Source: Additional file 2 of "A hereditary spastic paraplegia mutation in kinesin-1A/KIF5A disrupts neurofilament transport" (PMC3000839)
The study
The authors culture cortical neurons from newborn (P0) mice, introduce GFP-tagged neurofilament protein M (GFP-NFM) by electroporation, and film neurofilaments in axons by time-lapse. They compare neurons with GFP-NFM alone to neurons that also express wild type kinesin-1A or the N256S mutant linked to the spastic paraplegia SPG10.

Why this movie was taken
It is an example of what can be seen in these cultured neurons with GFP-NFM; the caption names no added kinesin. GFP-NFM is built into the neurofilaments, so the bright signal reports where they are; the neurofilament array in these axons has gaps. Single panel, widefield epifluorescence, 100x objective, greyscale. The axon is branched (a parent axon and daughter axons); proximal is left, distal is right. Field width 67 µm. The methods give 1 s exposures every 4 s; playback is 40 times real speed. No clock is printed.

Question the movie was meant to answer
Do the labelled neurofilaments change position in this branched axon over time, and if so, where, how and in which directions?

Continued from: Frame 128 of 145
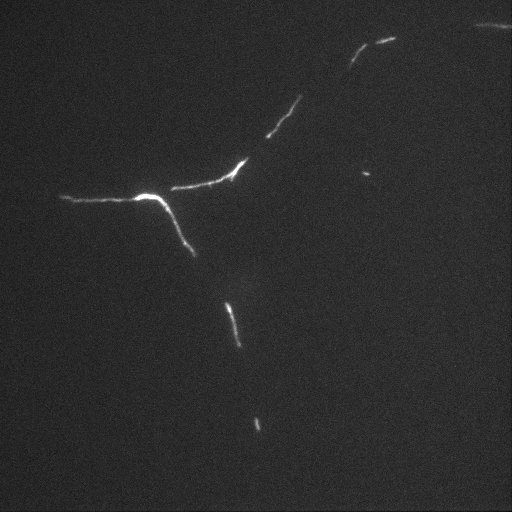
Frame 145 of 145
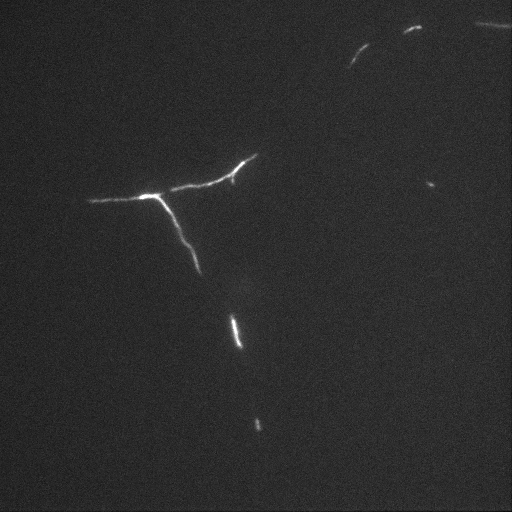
The upper daughter's 8 µm filament, whose distal end had begun drawing back, now makes a full retrograde run. Within 24 s it slides into the bunched piece; a filament of similar length then brightens the parent axon, emerges proximally and leaves toward the cell body at about 0.8 µm/s. These are probably the same filament, pulled by dynein through the fork, though the overlaps hide its identity.

Anterograde release into the lower daughter continues. GFP-NFM brightens down the lower prong, then a filament about 5 µm long crosses the gap and joins the 7 µm one, which ends brighter and over 1 µm shorter. A faint speck, probably a very short filament, runs about 30 µm distally at 0.9 µm/s, passing two paused filaments. The parent's trailing end advances almost 4 µm.

One member of the long-paused distal pair advances about 4 µm while its partner stays; the off-line filament resumes, moving about 8 µm. The array is therefore redistributed in both directions by filaments that pause, run and choose branches individually.

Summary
Neurofilaments act in this axon as individually driven cargoes: each pauses, runs or reverses while its neighbours stay still. Other work points to kinesin-1 anterogradely and dynein retrogradely along microtubules (PMC9410771); neither the motors nor the tracks are visible here. Early on (0–64 s), runs were anterograde, and the fork fed both daughters. At about 68 s a bright filament came in from beyond the lower daughter's distal edge, ran retrogradely past the resident array, had entered the parent by about 200 s and left toward the cell body at about 260 s. A second filament came retrogradely into the upper daughter at about 128 s and reversed repeatedly until about 244 s. The lower array then slid as a convoy toward the fork (about 260–388 s), drawing in polymer from beyond the view, while a bright group of filaments entered the parent (about 324–352 s) and split between both daughters. Opposing filaments overlapped and separated by about 388–412 s. Filaments next gathered near the fork, then moved into the lower daughter (412–576 s), while one filament left retrogradely. By the end the proximal parent had emptied. Runs were mostly 0.4–1 µm/s, with bursts to about 1.6; single-step jumps of 2–3 µm/s at about 68 s and 236–260 s are uncertain.

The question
Yes: labelled neurofilaments change position in the parent and both daughters, and they move both ways. The movie answers this clearly. Frames 1–17 show distal movement through the fork; frames 18–66 show a filament coming in from the distal lower daughter, crossing the fork and leaving by the parent. Frames 66–98 show the lower array withdrawing, and frames 83–94 show anterograde filaments distributed to both daughters. Gaps let both ends be followed, so sliding, rather than polymer growth, explains the clearest runs; the 8 µm filament keeps its length through several reversals. The GFP-NFM signal gained by the parent when the lower filament enters nearly equals what it later loses proximally, which supports one filament in transit. Movement is intermittent: one filament of the distal pair hardly shifts in 576 s. The answer is only partial where overlaps hide identities, and the movie cannot identify motors or test added kinesin.

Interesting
1. The upper daughter probably branches again. A short filament sits at the place where two routes diverge (frames 61–99), then leaves along the second route (frames 99–145), toward the line taken earlier by the isolated filament (frames 1–63). Filaments would then choose a route at two forks. Likely, though a crossing axon is possible; a membrane dye or tubulin label would tell.

2. The stranded 2 µm piece lies on a spot that stays bright and fixed from frame 1, through the sliding of the whole convoy. It was probably a short filament paused there throughout, exposed when longer polymer slid away, rather than a severed fragment. Fairly sure, although a fixed bend could also look brighter; photobleaching or photoactivating a segment beforehand, or two-colour filaments, would distinguish these.

3. In the convoy (frames 70–94) a dim gap stays about 5–6 µm ahead of the tail while everything moves tens of micrometres, pauses and restarts. Probably two filaments travel end to end in step, either coupled or on one track, in contrast to the independence seen elsewhere; an unevenly labelled single filament could look the same. Two-colour labelling would tell.

4. Filaments accumulate near the fork, then leave (frames 98–145). The branch point could be a temporary holding site where microtubule tracks diverge or motors compete. This is tentative from one axon; compare pause times at forks and unbranched stretches in many axons, with microtubules labelled and kinesin-1 or dynein reduced.

